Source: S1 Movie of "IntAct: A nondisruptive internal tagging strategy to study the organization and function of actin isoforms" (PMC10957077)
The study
Mammals have six very similar actin isoforms that are hard to tell apart in living cells. The authors insert short epitope tags inside the actin protein, rather than at either end, and test how the tagged actin behaves in human cells and in yeast.

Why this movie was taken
It is part of the live-cell tests of the tagged actin. The cells are human HT1080 fibrosarcoma cells in which both copies of the β-actin gene carry the ALFA tag between residues T229 and A230 (CRISPR knock-in). They were transfected with Lifeact-GFP, a general marker of filamentous actin that does not distinguish isoforms, and ALFA-Nb-mScarlet, a fluorescent nanobody that binds the ALFA tag and so reports tagged β-actin. No drug is mentioned. Three panels: left, Lifeact-GFP (grey); middle, ALFA-Nb-mScarlet (grey); right, merge with Lifeact green and nanobody magenta (overlap looks white). Airyscan imaging, one image per 15 s, 100 frames; the printed clock runs from 0 to 26 min. Scale bar 10 µm.

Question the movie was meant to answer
How does the distribution of the tagged β-actin compare with that of total filamentous actin in a living cell over time?

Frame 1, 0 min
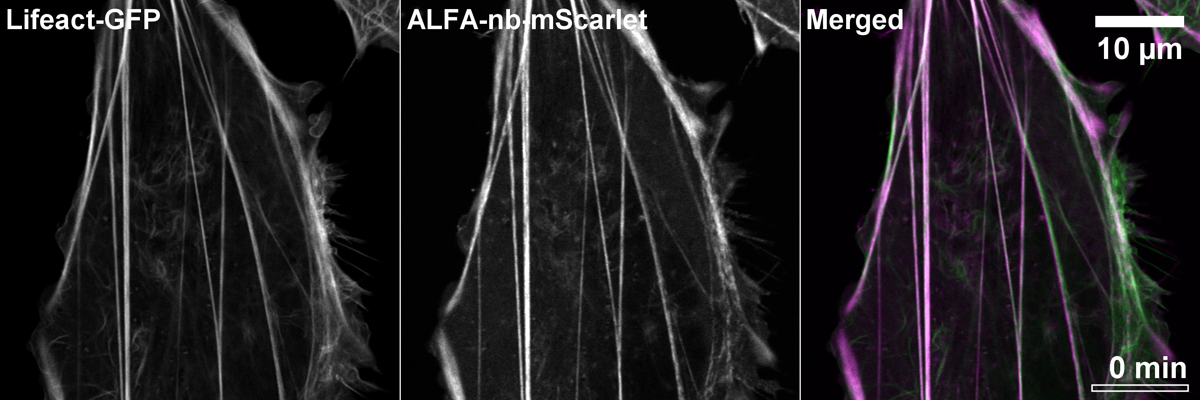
This HT1080 fibrosarcoma cell builds several actin networks from a shared pool of actin monomers. Stress fibres are contractile bundles of actin, crosslinkers and myosin II, usually anchored at focal adhesions. Ruffles and filopodia at the edge depend on rapid polymerisation, and their filaments typically turn over faster. Non-muscle cells make mainly β- and γ-actin. Here all β-actin carries the internal ALFA tag, so the nanobody reports β-actin, potentially both monomeric and filamentous, while Lifeact reports filaments of any isoform. The movie asks whether tagged β-actin enters the same structures and keeps pace as they remodel.

At the start, the cell looks spread and probably under tension: long, straight stress fibres run along its axis, and thick bundles brace its concave margins. Both probes mark these fibres, so tagged β-actin is present in the main contractile bundles. One margin also bears fine filopodia and small ruffles, suggesting local protrusive activity. There, and in the wispy, curved filaments of the cell centre, Lifeact is relatively stronger, whereas the nanobody favours many stress fibres. This could reflect isoform composition, but probe affinity, tag accessibility or expression level could equally produce it, and fine side-by-side offsets may be movement or misregistration between channels. Turnover cannot be judged from one frame.

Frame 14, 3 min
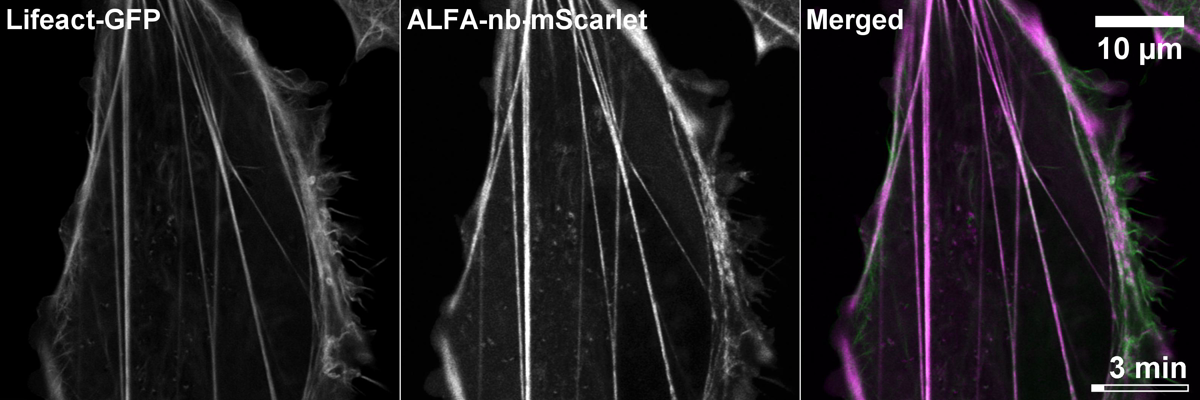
The cell is remodelling its fine actin within minutes and has begun to carry some stress fibres sideways. The curled central filaments thin to faint rings and puncta by 3 min, as expected if disassembly outpaces assembly; movement out of the thin optical section could contribute. The thick axial pair stays put, whereas the long fibre nearer the protrusive margin keeps its length and slides about 1.2–1.5 µm towards the cell axis, so it is intact but not fixed in place. Behind the opposite margin, a sparse Lifeact-rich mesh begins to fill in.

Tension is probably being redistributed too: a faint oblique strand becomes a straight, distinct fibre linking a main stress fibre to the cell margin, with a kink where they join. Both probes mark it, so tagged β-actin is present in a bundle that is reorganising. A neighbouring fibre weakens, perhaps by losing filaments or load.

Along the protrusive margin, filopodia change shape, and small rings and beads sharpen. Fast filopodia show up as displaced double copies because the nanobody image lags the Lifeact image by roughly 7 s, so their apparent mismatch is motion. Lifeact dims by about a fifth while the nanobody display stays level, so the merge's shift is no evidence of an isoform change.

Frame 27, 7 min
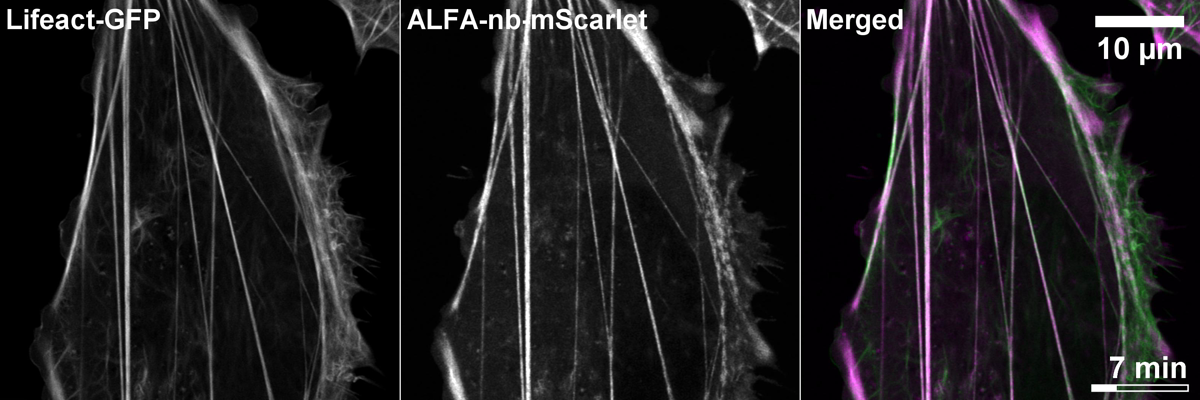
The cell is rebuilding its fine actin networks while its main stress fibres shift only slightly. In the cell centre, a small swirl of fine filaments is visible by about 4 min and grows into a dense, splayed tuft by 7 min, suggesting local nucleation, perhaps Arp2/3-driven, though filaments could also have moved into the optical section. Behind the opposite margin, the Lifeact-rich mesh becomes distinct by 5 min. Along the protrusive margin, ruffles broaden and a finer mesh fills in between the filopodia. Lifeact marks these networks much more strongly than the nanobody. That fits less tagged β-actin there, but equally restricted nanobody access or better Lifeact binding.

The oblique fibre straightens across the main stress fibre, losing most of its kink. Its far end draws a thin fibre inside the margin into a bend, so it is probably contractile and pulling.

Lifeact has brightened again, so bleaching alone cannot explain the earlier dimming; focus changes probably contributed.

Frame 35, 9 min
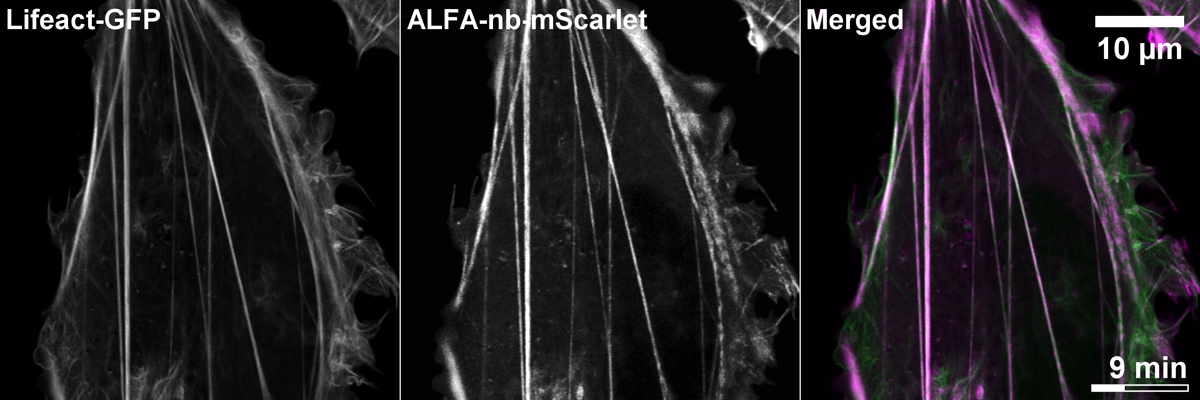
The cell loses one of its tensed links and pushes out new protrusions. Just after 7 min the oblique fibre gives way near its marginal end, and within about 30 s its free end draws back by roughly 10 µm, leaving a short, wavy stub that soon disappears. The thin fibre it had bent springs outward by about 0.6 µm and straightens. That recoil strongly supports the earlier inference that it carried tension; myosin pull on a thin, weakly anchored bundle probably caused the failure. The neighbouring stress fibres barely move, so the loss stays local.

From about 7.5 min, the protrusive margin extends a sheet that has folded into a ruffle by 9 min, with smaller protrusions on the opposite side. Tagged β-actin reaches their rims and tips, so the earlier impression of weak labelling in protrusions needs qualifying. The nanobody's apparent lead at advancing rims is no proof of enrichment, because it is imaged seconds after Lifeact.

A second tuft, beside the thick axial fibres and far from their convergence, becomes prominent. A smooth-edged region beneath the protrusive-side fibres, probably the nucleus, loses nanobody haze but keeps Lifeact haze, which suggests that the optical section or the nucleus has shifted.

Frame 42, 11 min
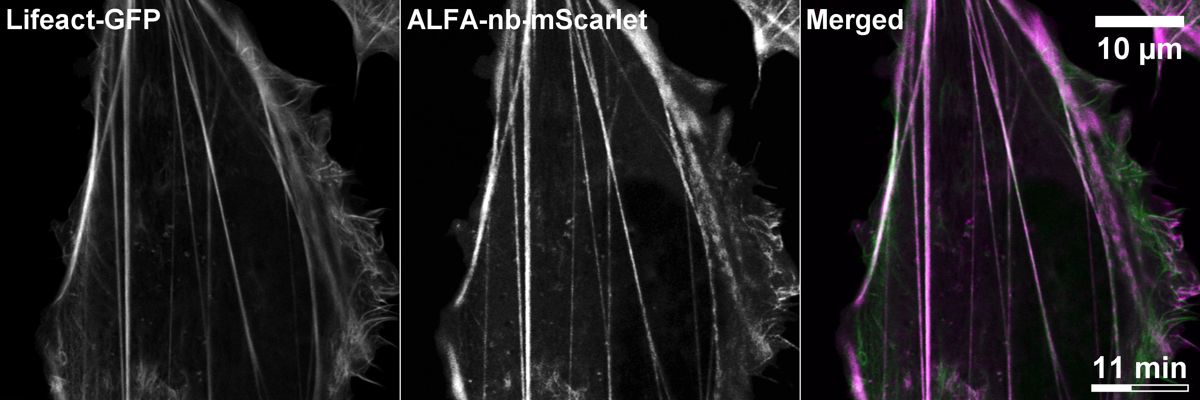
The cell is turning over its fine actin again, while the marginal stress fibres on the protrusive side start to slide inward. On the protrusive margin, the folded sheet collapses back towards the cell: the gap it enclosed shrinks and is gone by about 10 min, leaving a fringe of short, curved spikes. A long, thin filopodium nearby withdraws as well. Retrograde flow and disassembly probably outpace tip polymerisation here, although folding out of the optical section could contribute.

The nanobody stays bright on spike tips and Lifeact at their bases. Tagged β-actin clearly reaches fresh protrusions, but the delay between exposures, focus offset at raised tips or probe preference could each mimic enrichment.

In the cell centre, the filament wisps fade to puncta just as the probable nucleus reaches its darkest in the nanobody channel, so a shift of the optical section may explain much of this loss. The tuft lower in the cell remains. On the opposite margin, small protrusions withdraw, the concave edge bundle brightens in Lifeact, possibly reflecting reinforcement, and the Lifeact-rich mesh behind it grows dense while its filaments drift inward.

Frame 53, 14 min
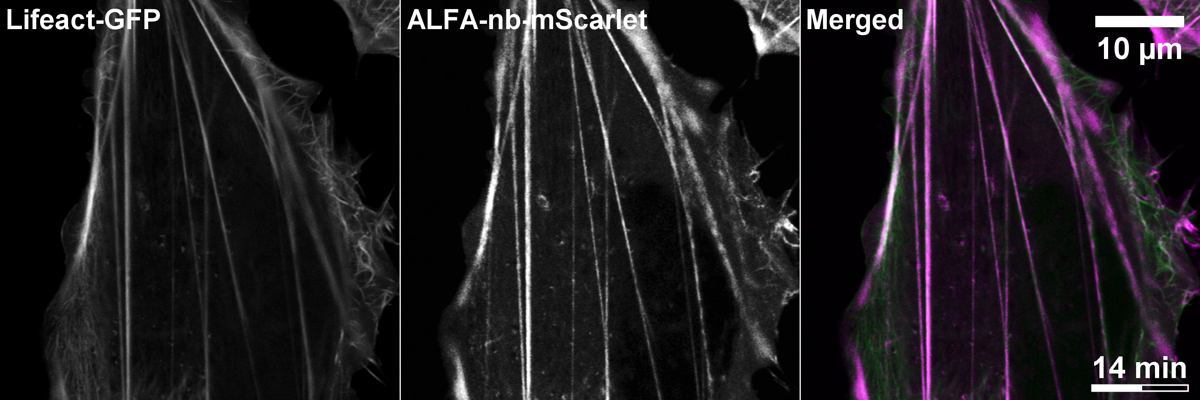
The cell is consolidating bundles along its protrusive side and sweeping stress fibres inward, while the edge beyond them keeps turning over. The broad, mottled marginal bundle narrows into a smoother cable. The dark gap beside it widens because the neighbouring stress fibres slide about 1.5 µm towards the cell axis at some 0.4 µm/min, faster than the cable; the probable nucleus shows through between them. The thin fibre that once carried the oblique link slides with them. Myosin tension straightening bowed fibres would explain this. From about 12 min the cable's far end thickens into a nanobody-rich patch, perhaps an anchorage at an adhesion, though no adhesion marker is present. Near the convergence, a faint strand becomes a strong fibre in both channels within about a minute, through reinforcement or a focus change.

Beside the thickened end, the curved spikes collapse by 12 min. Further along, a small loop becomes a ragged, nanobody-bright ruffle within about 2 min, while Lifeact dominates the mesh behind it.

Behind the opposite margin, the Lifeact-rich mesh lengthens into filaments nearly parallel to the edge bundle and keeps flowing inward. The lower tuft, visible in both channels until 13 min, fades by 14 min as Lifeact dims overall, so focus may contribute.

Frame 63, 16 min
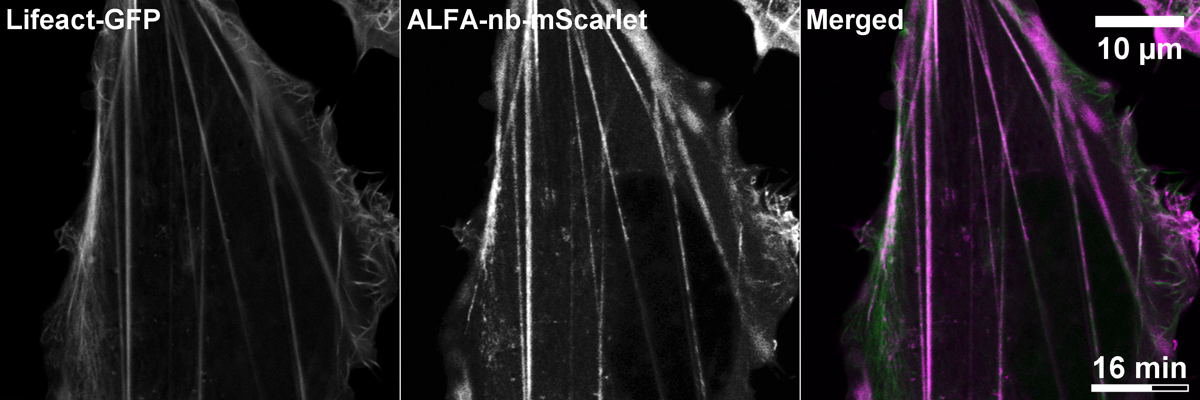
The cell is renewing actin at both margins while its stress fibres continue to slide inward. On the protrusive side, the Lifeact-rich mesh thins from about 15 min as the ruffle beyond it grows into a tangle of nanobody-bright folds and spikes. By 16 min a short, straight bundle marked by both probes emerges where the mesh has cleared. Some mesh filaments may have been aligned and bundled by myosin while others disassembled, but the frames do not trace them directly. The marginal cable narrows further, and two fibres inside it close up until they read as one, consistent with lateral merging.

On the opposite margin, a small protrusion appears at about 15 min and becomes a ragged ruffle within a minute. Just behind it, the compact edge bundle shortens from its far end and opens into the mesh already lying there; its nanobody signal breaks into streaks, and one thin strand separates and lengthens. Crosslinking or anchorage may be loosening. The mesh filaments move inward together at about 0.4 µm/min, so flow is feeding this region. Several stress fibres dim along part of their length, so a focus shift may contribute. Tagged β-actin again reaches new protrusions, but its enrichment remains unproven.

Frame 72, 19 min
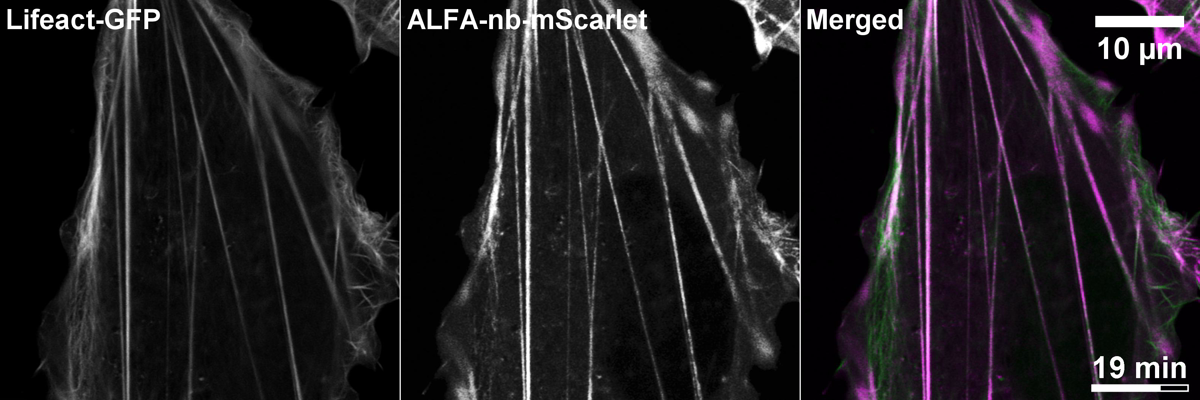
The cell is replacing one round of protrusion with a denser network behind the edge, while actin on both sides is carried inward. On the protrusive side, the nanobody-bright tangle of folds and spikes draws in and compacts from about 17 min, as expected if retrograde flow and disassembly outpace growth. Behind it, a Lifeact-rich mesh refills the marginal band by 19 min, perhaps through new branching or filaments carried inward. The short, straight bundle persists beside it, so the mesh regrows without dissolving that bundle. The marginal stress fibre has nearly finished its inward slide, but a fibre nearer the axis moves by about 1 µm, so the shift reaches deeper into the cell. Near the fibre convergence, a small rounded lobe swells until about 18 min, then withdraws.

On the opposite margin, the ragged ruffle smooths into a low, rounded lobe. Behind it, the mesh filaments move inward and along the cell at roughly 0.8 µm/min and become wavy, and the nanobody streaks among them fade, while the adjoining edge bundle keeps both probes. Coherent motion shows that this is genuine remodelling, not focus. The mesh's weak nanobody signal could reflect less β-actin or poorer probe binding.

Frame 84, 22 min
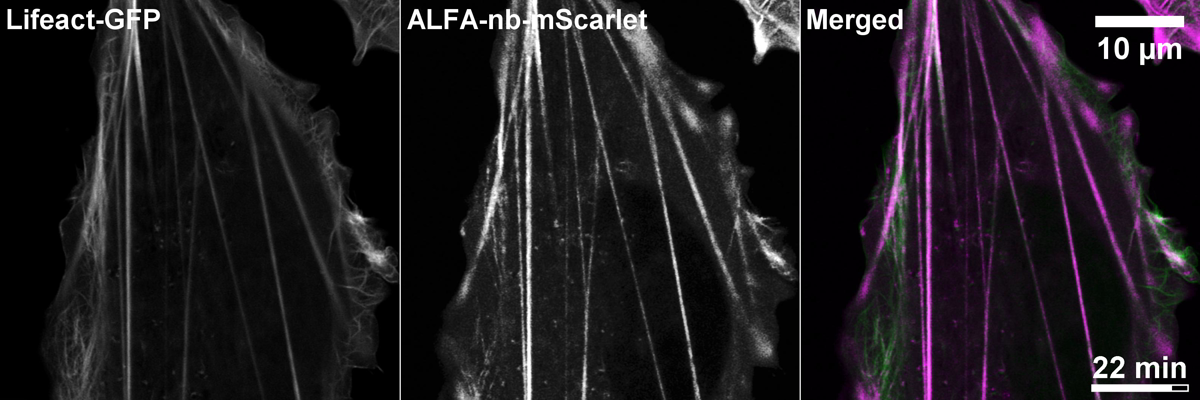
The cell is cycling short-lived protrusions at both margins while inward-moving filaments gather into bundles. On the opposite margin, the low lobe sharpens into a nanobody-bright fold by about 20 min; fine spikes extend beside it by 21 min and have largely withdrawn by 22 min. Behind them, the edge bundle's strands separate in Lifeact while its nanobody signal stays strong and reaches further along the margin. The mesh keeps flowing inward at roughly 0.8 µm/min, and along its inner border filaments collect into a long strand that both probes mark. Mesh actin is therefore probably being aligned into a bundle, with tagged β-actin clearer there than in the loose mesh.

On the protrusive side, the tangle condenses into a compact cluster with radiating strands, perhaps gathered by retrograde flow or myosin. Both probes mark it strongly, so Lifeact and tagged β-actin can coincide outside stress fibres. The short, straight bundle beside it becomes indistinct, so its earlier persistence was temporary.

The outer stress fibres now hold their course. Near the fibre convergence, a short, tapering fibre strengthens in both channels, through assembly or a focus change. A neighbouring cell extends a nanobody-labelled filopodium within about 30 s, then withdraws it over roughly two minutes.

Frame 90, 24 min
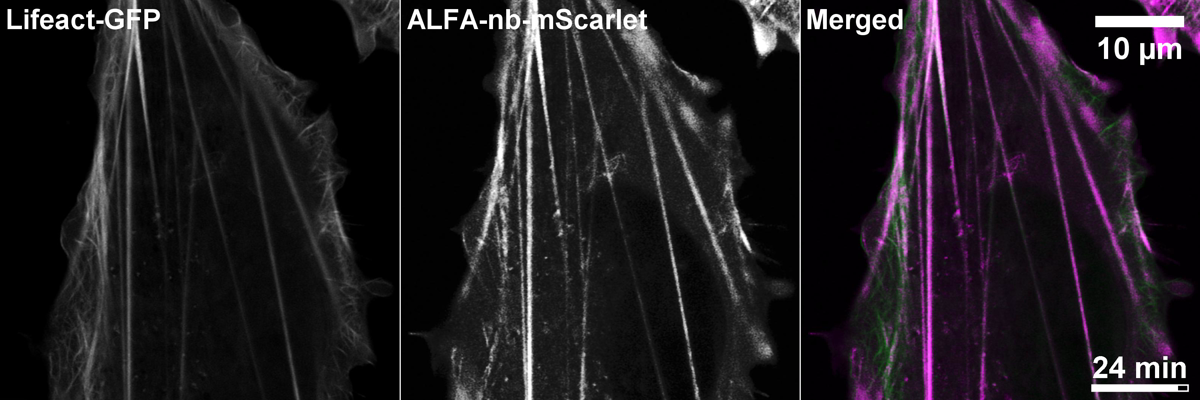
The cell dismantles its compact protrusive cluster and starts smaller protrusions elsewhere, while most long stress fibres hold their course. The cluster collapses within about 15–30 s, leaving a short, straight bundle along the margin that both probes mark. Disassembly with alignment of surviving filaments would explain this, though part of the cluster may have folded out of the optical section. Just beyond, a smooth, rounded lobe swells over about a minute; Lifeact outlines it with few internal filaments, so it could be a pressure-driven bleb.

On the opposite margin, a nanobody-bright hook curls outward within about 15 s at 23 min, then draws in. Behind it, the edge bundle separates into strands and its tip dims in nanobody, perhaps as crosslinking or anchorage loosens. A fine spike appears further along by 24 min.

The tapering fibre near the convergence strengthens and lengthens in both channels, favouring assembly over a brief focus change. In the cell centre, a small curl, clearest with the nanobody, meets an oblique fibre that dims beyond that point.

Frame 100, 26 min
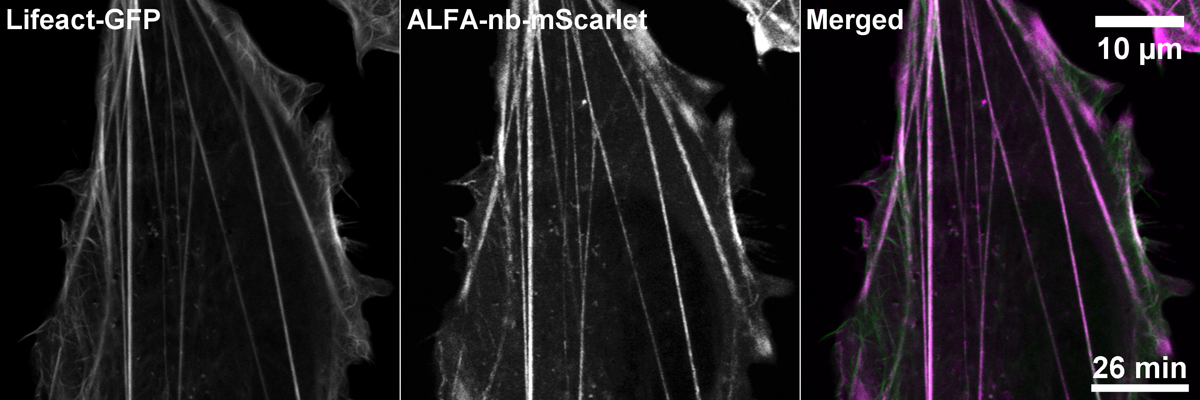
The cell starts another round of protrusion on the margin opposite the main protrusive side and strengthens a bundle along the protrusive one, while the long stress fibres keep their course. Fine spikes shoot out beside the opposite edge bundle within about 15–30 s and have mostly withdrawn by 25 min. A pointed sheet then grows there within about 30 s and splits into branching spikes by 26 min, as expected from rapid polymerisation at the membrane. Both probes reach it; the nanobody's lead at the rim partly reflects growth between the two exposures. A nanobody-bright fold curls up further along.

On the protrusive side, the short bundle left by the collapsed cluster lengthens and brightens in both channels into a curved cable along the concave edge, probably a contractile bundle now bearing that edge. The rounded lobe becomes angular and gains filaments, consistent with actin refilling a bleb, although a small lamella remains possible. The central curl vanishes and the oblique fibre becomes continuous again, so its earlier dimming was probably temporary or focal.

Over the movie, tagged β-actin marks both stable bundles and fast-changing protrusions. Its balance with Lifeact differs between networks, but these probes alone cannot show whether that reflects isoform sorting.

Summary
This fibrosarcoma cell keeps contractile bundles and fast-renewing edge networks side by side, presumably from a shared monomer pool, and carries actin inward on both sides. The thick axial fibres stay almost fixed from 0 to 26 min. The fibres on the protrusive side remain intact but slide 2.5–4.5 µm towards the cell axis: one mainly before 9 min, the marginal ones mainly from 9 to 19 min, at about 0.4–0.6 µm/min. Meanwhile the broad, mottled marginal band narrows into a cable. Myosin tension straightening bowed fibres would explain this, though myosin is not imaged. An oblique fibre straightened from 3 to 7 min, then gave way; its free end drew back about 10 µm within some 30 s and the thin fibre it had bent sprang back, so it was under tension.

Behind the opposite margin, a Lifeact-rich mesh starts by 3 min, is dense by 11 min and flows inward at about 0.4–0.8 µm/min; some of it gathers into a strand by 22 min. The protrusive margin raised a folded sheet by 9 min, lost it by 11 min, and built ruffles that condensed into a cluster at 22 min. The cluster collapsed by 24 min into a bundle that strengthened by 26 min. Central wisps faded and returned, but a probable nucleus in the same area darkened in the nanobody channel as they faded at 9–14 min, so shifts of the optical section explain part of that.

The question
The movie answers partly. Tagged β-actin follows much of the total filamentous actin: both probes mark the long stress fibres throughout, the compact cluster at 22 min and many new protrusions. The distributions are not identical. The nanobody is relatively stronger in stress fibres and thick edge bundles, while Lifeact dominates the fine mesh behind both margins (14 and 22 min); this recurs in slow structures, so motion cannot explain it. The nanobody's lead at fast rims and tips is different. Its image lags the Lifeact image by roughly 7 s, so it lies outside Lifeact at advancing edges, inside at retracting ones, and matches at still ones. On the display scale, a weaker rim preference remains after allowing for this. Antibody work reports β-actin mainly in stress fibres and γ-actin in cortical and lamellipodial networks of fibroblasts (PMC9775052), which fits the fibre–mesh difference. Isoform sorting stays open, because probe affinity, tag accessibility, unbound nanobody and focus also affect the balance, and brightness over time cannot be compared because the nanobody display stays nearly constant. No other isoform is shown. A separate film of the tagged line shows the nanobody filling lamellipodia without a bright rim.

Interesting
1. The mesh favours Lifeact and the bundles favour the nanobody, even where mesh filaments gather into a bundle (22 min). The pattern is fairly certain; its cause is not. The rim preference is weaker evidence, since other actin binders also label protruding edges better than Lifeact (PMC10976963). Image both channels simultaneously, swap the fluorophores, add a membrane marker, and compare tagged γ-actin.

2. The oblique fibre failed just after 7 min, first near its marginal end, while neighbouring fibres held. Tension is very likely, given the recoil; whether the fibre or its junction gave way is unclear. Image zyxin and paxillin, since zyxin is known to mark strained fibre sites, and compare laser cutting with and without myosin inhibition.

3. Stress fibres slid inward on one side while mesh flowed inward on the other, and the outer fibres stopped by about 19 min. The motion is measured; a shared myosin-driven cause is a guess. Photobleach stripes across fibres and mesh, image myosin II with traction-force microscopy, and inhibit myosin to see whether both movements stop.

